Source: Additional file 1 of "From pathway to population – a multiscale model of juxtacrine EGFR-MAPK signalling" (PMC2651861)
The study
The authors build a computer model in which individual epithelial cells are software agents, each containing equations for EGFR-to-Erk signalling switched on by contact with a neighbour. They use cultures of normal human urothelial (NHU) cells to set and check the rules for how the virtual cells move and touch.

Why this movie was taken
To observe real cells at low density in low calcium medium (0.09 mM; near-physiological is 2 mM). Calcium matters because the adhesion protein E-cadherin needs it outside the cell to work. Single panel, greyscale transmitted-light time-lapse; no fluorescent marker is described, so grey levels do not report any protein. The caption gives a recording rate of 1 frame per minute; the file has 60 frames. No clock or labelled scale bar is visible in the two frames seen, and the exact optics and total duration are not stated. Small dark blurred spots stay at the same image positions in both frames.

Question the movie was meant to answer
How do urothelial cells at low density in low calcium move and interact with their neighbours, and how long do any contacts last?

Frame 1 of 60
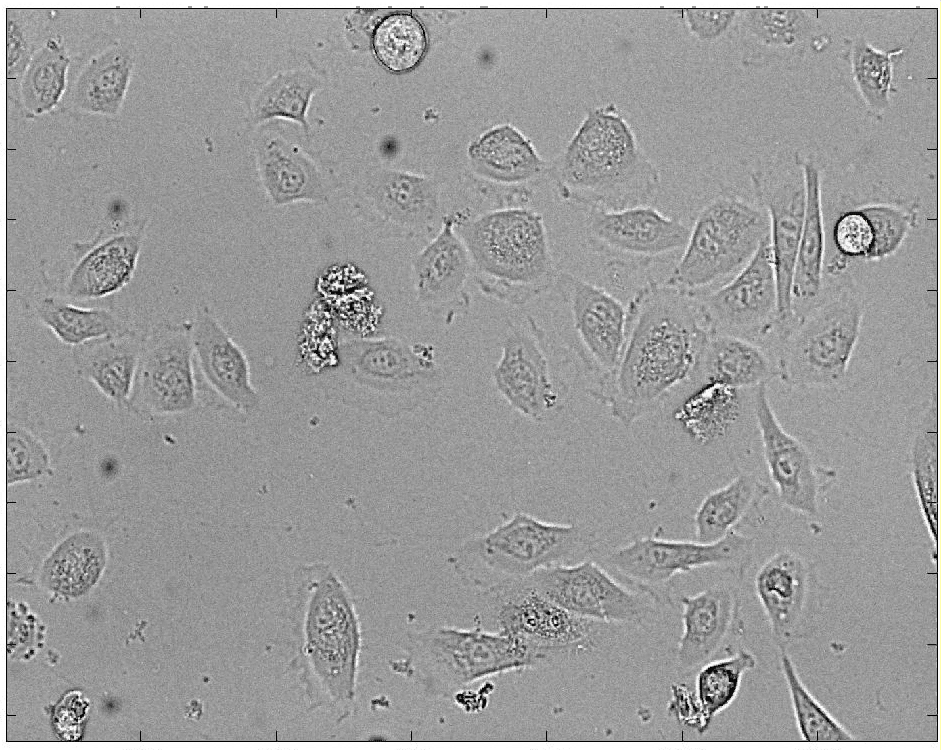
Normal human urothelial cells, the epithelial cells that line the bladder and urinary tract, are spread here as a sparse population of separate, crawling-type cells rather than a sheet. Each has a thick body around a nucleus with visible nucleoli, and many have a thin, faint skirt of lamella, where actin polymerisation normally pushes the edge forward while integrins grip the substrate. Some are broad and polygonal, others drawn into spindles with tapered ends, which suggests that many are polarised for migration, though one frame cannot show movement.

When such cells meet, E-cadherin normally binds its partner on the neighbour, but only when extracellular calcium stiffens it. At 0.09 mM that adhesion should be weak. Contact matters because membrane-anchored ligand on one cell can activate EGFR on the next and, through Ras, Raf and MEK, Erk; contact duration could therefore set the signal.

Already several cells abut or overlap in loose clusters, yet gaps remain and no continuous epithelial border has formed. Touching does not prove adhesion; the test is whether neighbours stay together or slide apart. A few rounded, refractile cells may be dividing or detaching, and the coarse granular clumps are probably dead cells.

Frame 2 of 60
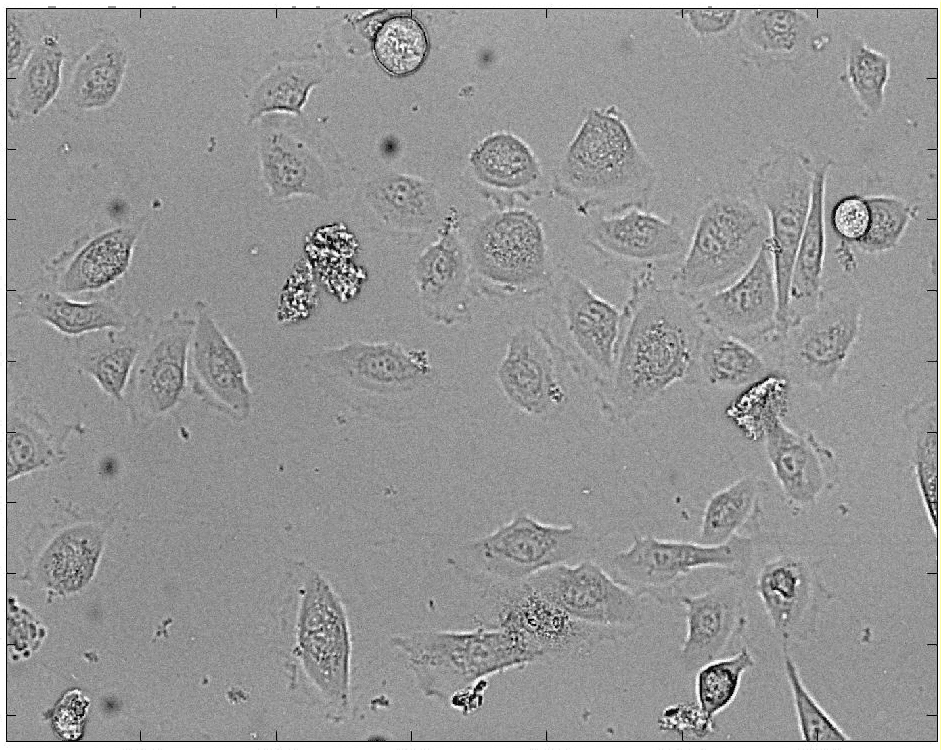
The urothelial cells are remodelling their edges faster than they are changing position, so most neighbours stay the same. At the left border a cell has spread a wider, ragged lamella, and near the bottom a clustered cell has broadened its outer edge. A small cell at the upper right has lost its bright, pointed projection. Actin-driven protrusion and myosin-driven retraction probably underlie these changes.

In the left-hand trio, the outer cell lies against its neighbour mainly at its upper end while their lower ends are separated, and its lamella has spread into that space. The pair above and the crowded group on the right remain close. One interval cannot separate weak adhesion from simple proximity, or show whether EGFR is being activated.

The granular clumps shift farther than most cells while staying granular, and in different directions. This fits loosely attached dead material, perhaps tugged by cells; one now rests against the spindle cell's tip. The large rounded cell has neither divided nor detached.

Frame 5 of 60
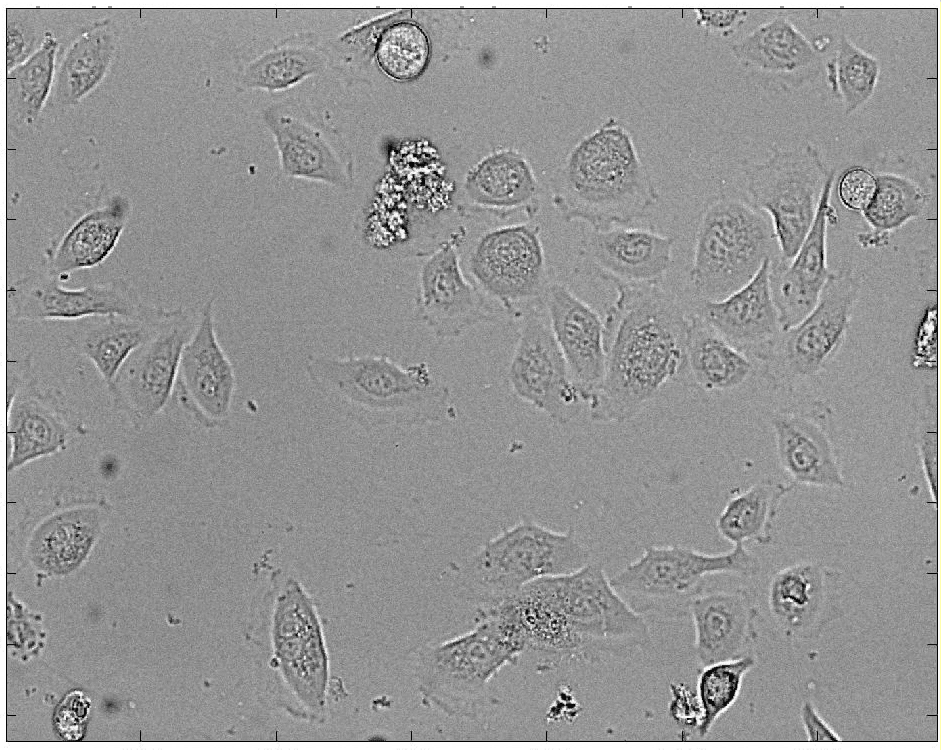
The urothelial cells are now exchanging contacts by crawling: some pairs meet while others part. In the centre, two cells separated by a clear gap have moved together and now lie side by side. At the left, the pair above the trio has drawn apart as its upper cell moved off, leaving a narrow gap.

In the crowded group on the right, one of two parallel spindle cells has pulled in its long lower tail, and its neighbour's body has shifted into the space vacated. Myosin-driven contraction and release of rear integrin grips probably caused the recoil. This sliding fits weak E-cadherin adhesion at low calcium, though the left-hand trio remains together, so contacts are not uniformly brief. Erk activity remains unseen.

My suggestion that cells tug the clumps now looks weak: one crossed over a cell and drifted away, while another now hides a cell beneath it, so loose debris carried by medium is more likely.

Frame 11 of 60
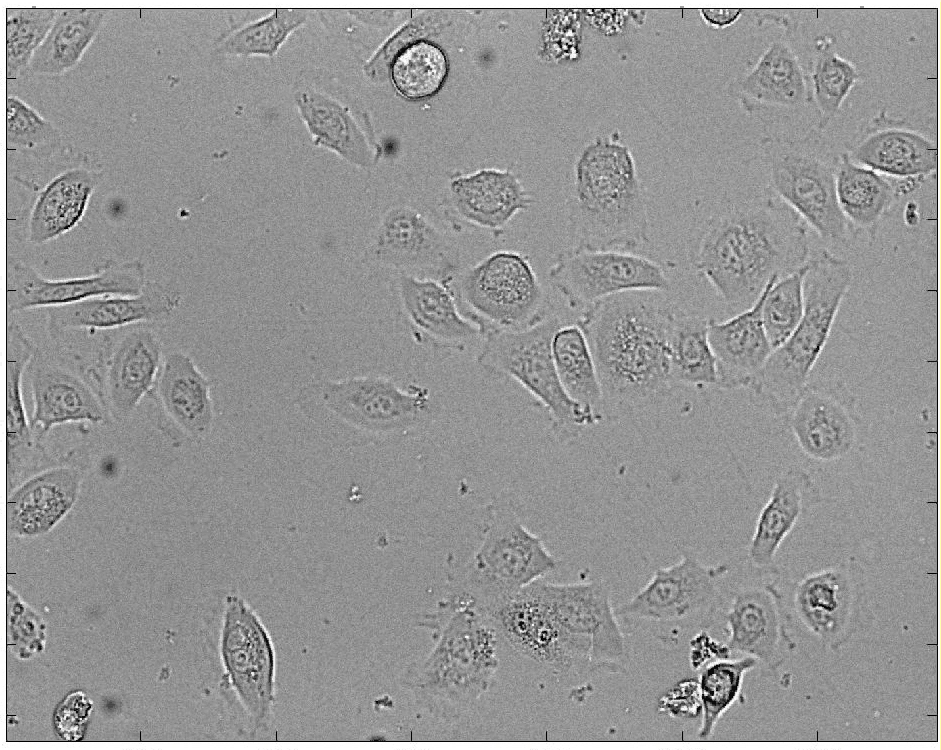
The urothelial cells are trading neighbours, and individual contacts differ widely in how long they last. The left-hand trio, which I used as an example of lasting contact, has broken up: one end cell crawled away and now lies alongside the elongated cell above, while the other two stay close. At lower right, two cells stayed joined by a thin process until it gave way between the last two frames, and the lower cell pulled its tail in. The central pair remains side by side. Weak E-cadherin bonds probably let traction from crawling break some contacts, while crowding or shared alignment may keep others. Any contact-driven EGFR signal could therefore be brief or sustained, though none is visible.

At upper right, a round cell that sat beside its neighbour flattened late in the interval, so it was reattaching or finishing division, not dying. The drifting clump uncovered an intact spread cell, supporting loose debris.

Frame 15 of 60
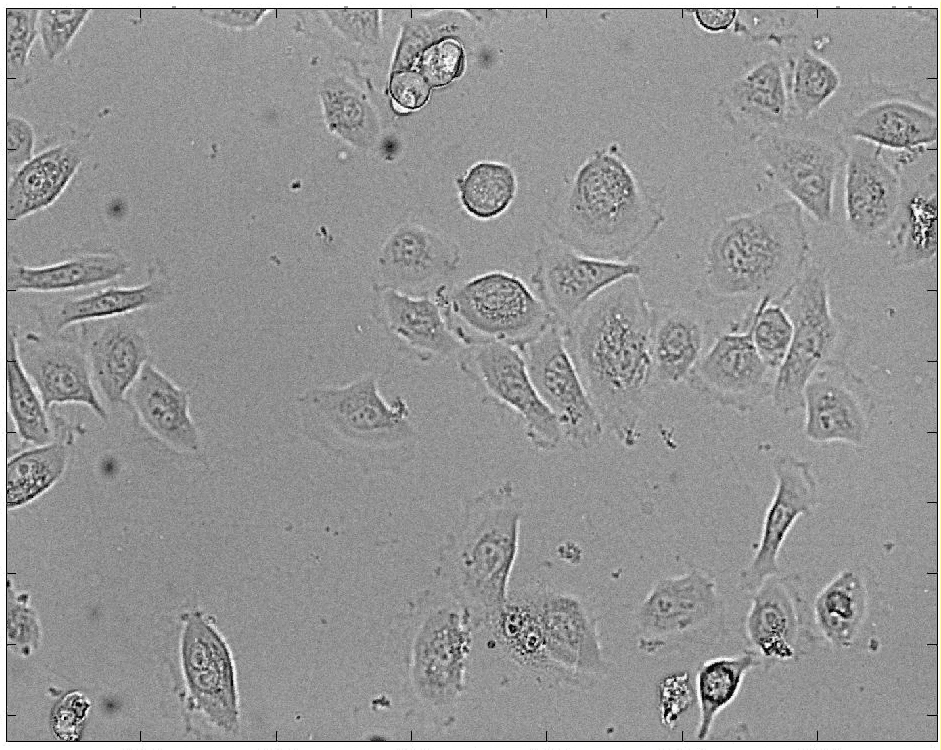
Two urothelial cells are now at different stages of what looks like division, so proliferation as well as crawling is changing who neighbours whom. The large rounded cell near the top, previously unresolved, was mitotic: it lengthened, swelled smooth blebs at its outer ends, pinched at its waist and is now two smaller, round daughters still pressed together. An actomyosin ring normally drives this cleavage, and blebs at the poles often accompany it. The spiky cell above the central cluster has pulled in its projections and become a smooth sphere, probably entering mitosis, although detachment is possible until it divides. Division creates close neighbours without any migratory encounter, and so possibly a juxtacrine signalling opportunity.

Elsewhere, crawling continues to make and break contacts. The lower-right spindle cell extended its tail to the cell below. In the bottom cluster, the outer cell withdrew its lamella, opening a gap, while the upper cell stretched into a tapered shape with its tail still touching the granular cell. This uneven turnover again fits weak adhesion.

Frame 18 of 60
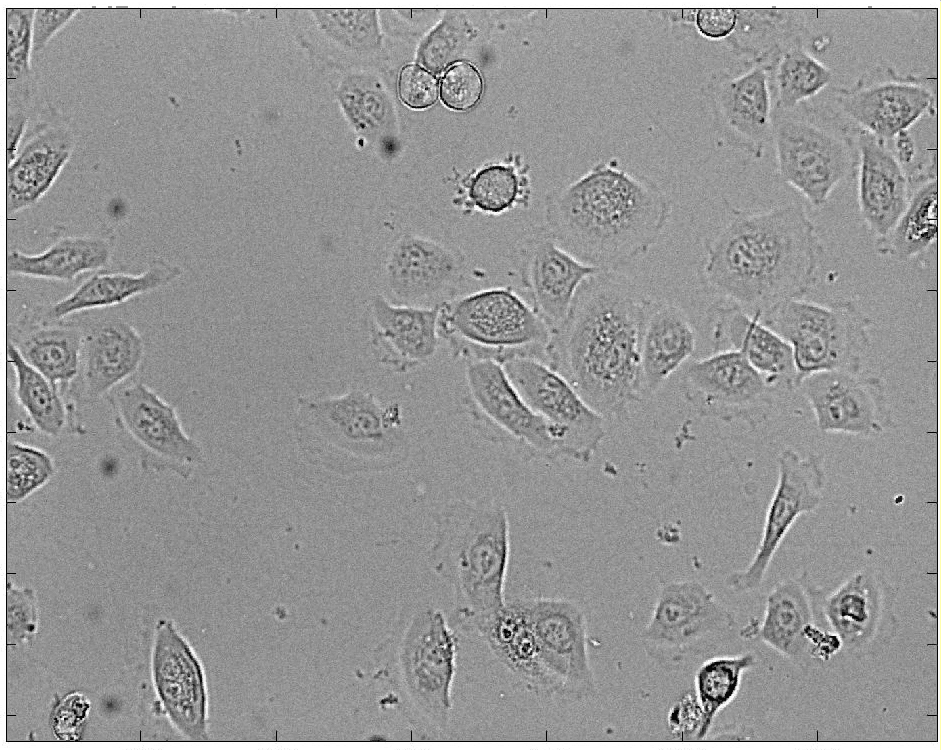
The rounded urothelial cell above the central cluster is still drawing inward, leaving a fringe of small beads around a body whose outline stays smooth and intact. In other cells, mitotic rounding leaves retraction fibres carrying beaded integrin adhesions (PMC9106588), so this fringe fits mitotic entry, though shedding in early apoptosis could look similar until the cell divides or fragments. The two new daughters have pivoted from diagonal to side by side, still touching; one carried a smooth bleb for two frames and then rounded again, so they have probably not yet regained firm integrin grip.

In the crowded right-hand group, the spindle cell kept its long rear tail until the last interval, then recoiled into a compact body with a broad outward lamella, opening a gap from the cell below. The small rounded cell beside it flattened into an angular shape but kept its neighbours. The lower-right spindle's tail also left the cell beneath it, so that contact was brief, while the parallel pair below the oval cell persists. Weak adhesion probably lets cell traction decide which contacts last.

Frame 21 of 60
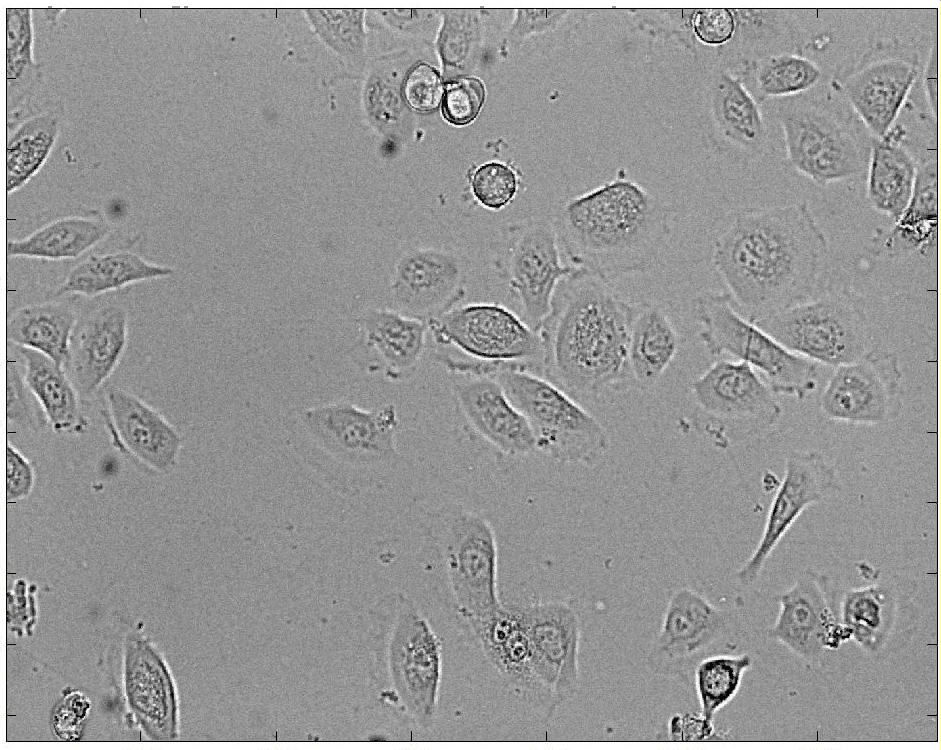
The urothelial cells keep rearranging through shape change. In the right-hand group, the small angular cell has stretched into a long strip, pushing lamella out at both ends and sliding between its neighbours without leaving them. Actin-driven protrusion probably powers this, and such gliding contact fits weak E-cadherin adhesion. On the left, two cells have closed the gap between them. The parallel pair still touches, although one partner has shortened while the other spreads a fan-shaped lamella at its free end.

The rounded cell's fringe has shrunk steadily around an intact body, as retraction fibres would, but it has not divided. The two daughters remain together; one is swelling a smooth bleb that doubles its outline, so its loss of roundness reflects cortical pressure and not yet reattachment.

These rearrangements look fast for epithelial cells at one frame per minute: the central oval cell has crossed roughly its own length about every fifteen frames. Contact lifetimes are safer counted in frames.

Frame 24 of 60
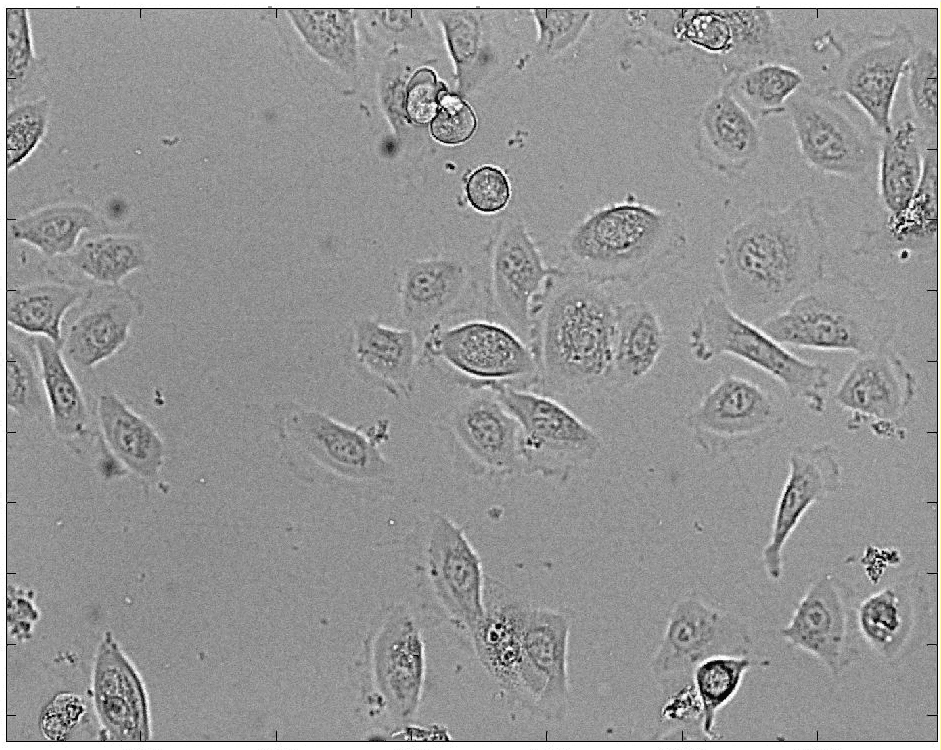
The two daughters are blebbing strongly rather than settling down. Large, smooth bulges form on different sides of them from frame to frame while the cells stay pressed together. Blebs form where pressure generated by myosin pushes membrane off a weakened actin cortex. In other cells this often accompanies the end of division, although early apoptosis can look similar. Another rounded cell, at the upper border, lengthened into an oval and then became lumpy at one end within two frames, as the first dividing cell did just before it cleaved, so it may be starting to divide. The sphere above the central cluster threw one small, brief bleb, has lost nearly all its fringe and remains undivided.

In the right-hand group, the cell beneath the long strip kept a thin link, then let go and withdrew as a compact cell ringed by lamella. The strip still touches its other neighbour, so one cell can lose one contact and keep another. On the left, a spindle cell recoiled its pointed tail within one frame but kept its partner. This selective release fits weak adhesion.

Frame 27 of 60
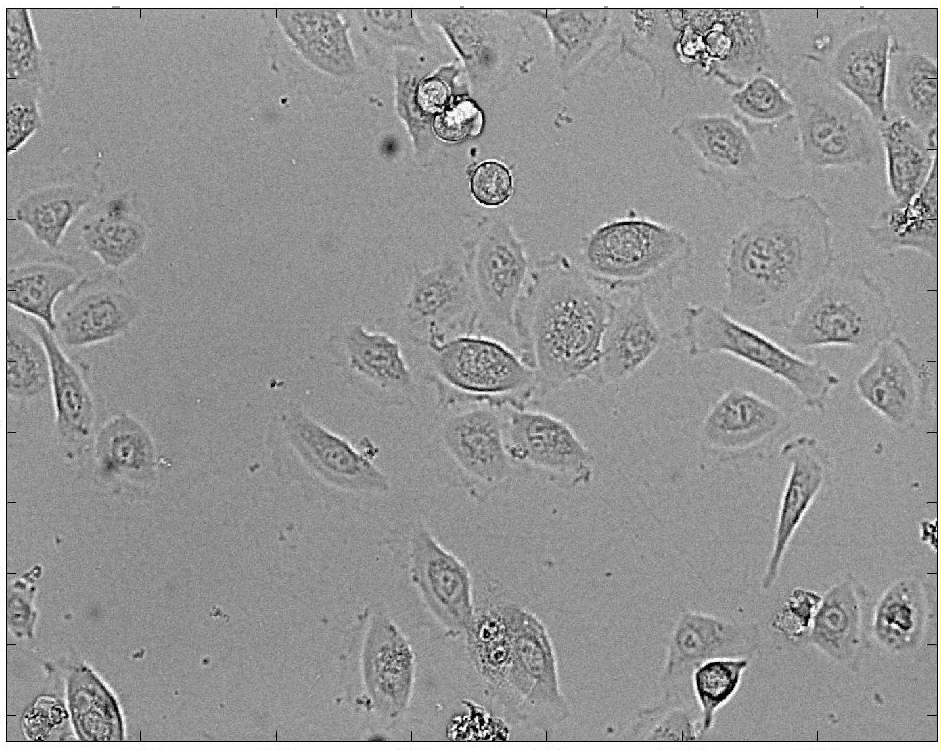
The urothelial cells are trading contacts by changing shape more than by travelling far. Below the oval cell, one partner of the pair pulled in the tapered tip that reached toward it and became compact, yet stays beside its partner. In the central cluster, the upper cell slid toward its left neighbour until their thin lamellae met, while the small cell on the far side spread. On the right, the long strip's remaining neighbour drew back and widened its lamella, so only thin edges may still touch. Actin protrusion at one edge and myosin-driven retraction at another probably explain this turnover, which fits weak E-cadherin adhesion.

The upper-border cell has split into two bodies of similar size, separated within one frame and both throwing small blebs. Lengthening followed by an even split is what the first division looked like, so this is most likely a second cleavage and not fragmentation. The older daughters are still blebbing and have not flattened, with lobes changing from frame to frame. The sphere stays intact and undivided, so its prolonged rounding favours neither mitosis nor death.

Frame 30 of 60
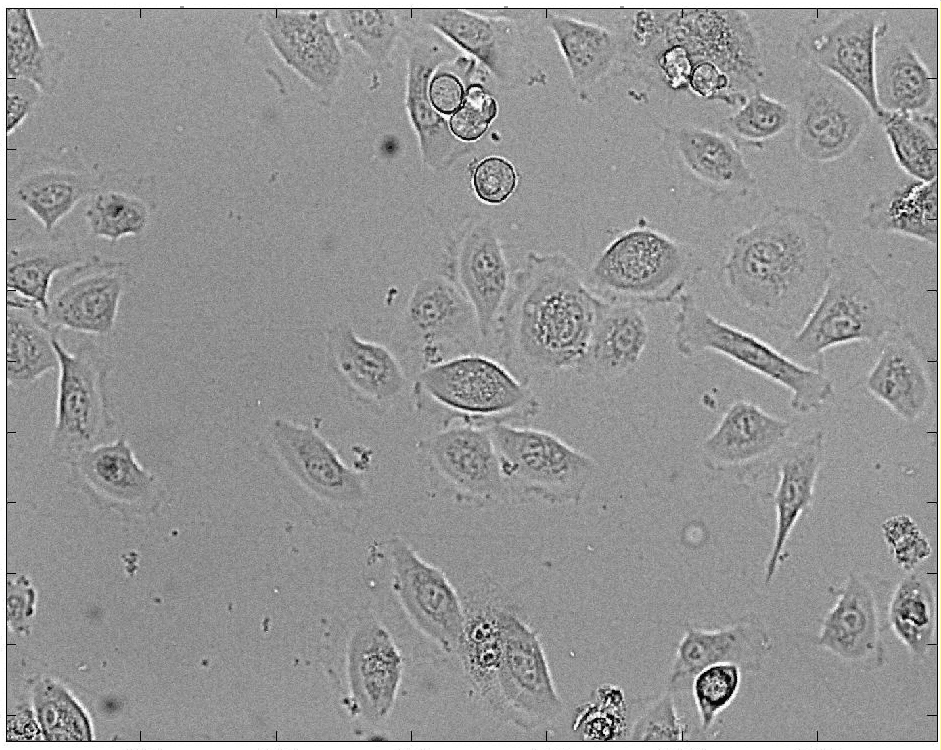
The urothelial cells are probing for neighbours again, so contacts here can be renewed as well as lost. On the right, the long strip's neighbour, which had drawn back, reshaped into a triangle and sent a tapered process back to the strip. At the strip's other end, the oval cell pivoted and spread its lamella until the thin edges nearly met or just touched. On the left, the spindle cell held its long tail almost throughout, then shortened it and broadened while staying beside the border cell. Local actin protrusion and myosin-driven release probably drive this. If contact activates EGFR, a pair could receive repeated pulses, though no signal is visible.

The two daughters now differ: one is a smooth sphere, while the other still bulges from changing sites, so its cortex has probably not stabilised. Neither has flattened. The nearby sphere remains undivided. Near the bottom, a compact, dark-rimmed cell withdrew its side process and rounded into a teardrop, an early sign of either mitosis or detachment.

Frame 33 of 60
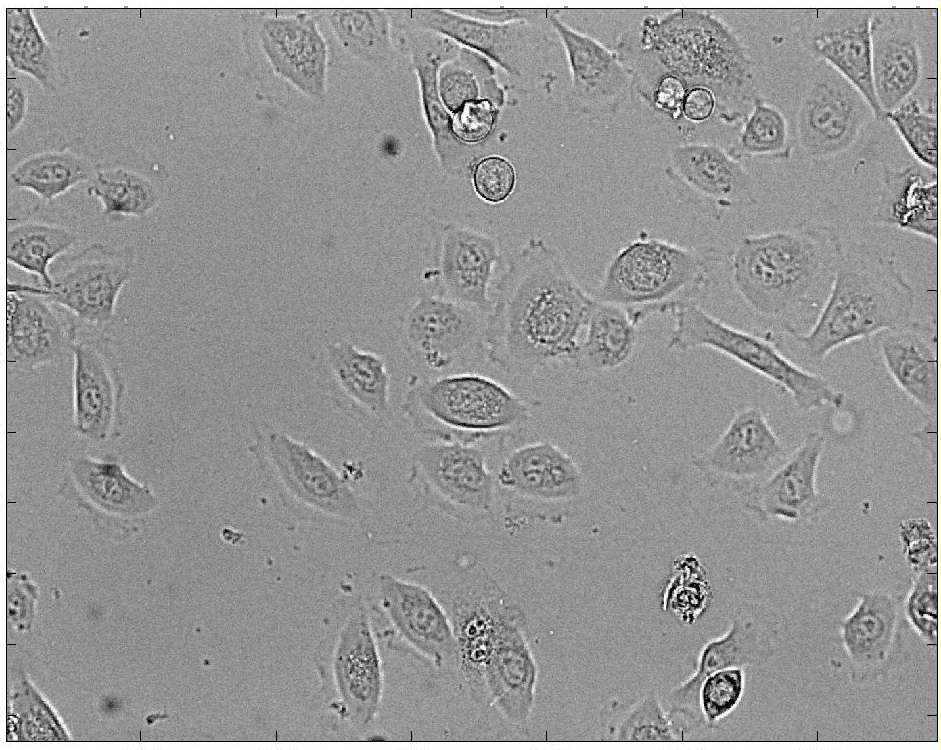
One of the two daughters is spreading back onto the substrate, which supports a completed division rather than early death for that cell. The smooth sphere lost its refractile rim first, then pushed a thin lamella out around a now flatter body, probably as integrins regained grip and actin drove the edge. Its sister is still rounded and lumpy, so re-entry into the crawling population is not synchronous and the sister's fate remains open. The nearby sphere is still undivided.

Below the oval cell, the long-lasting pair is parting: the right partner drew in its tapered end and rounded, opening a gap between the bodies, though faint lamellae could still touch. The left spindle withdrew its tip from the border cell, and the lower-right spindle recoiled its long tail within one frame. Meanwhile the ruffled lamella of the upper oval cell has advanced along the small cell's border until its edge meets, or nearly meets, the lamella at the strip's end. Even durable contacts seem reversible, as expected with weak E-cadherin adhesion.

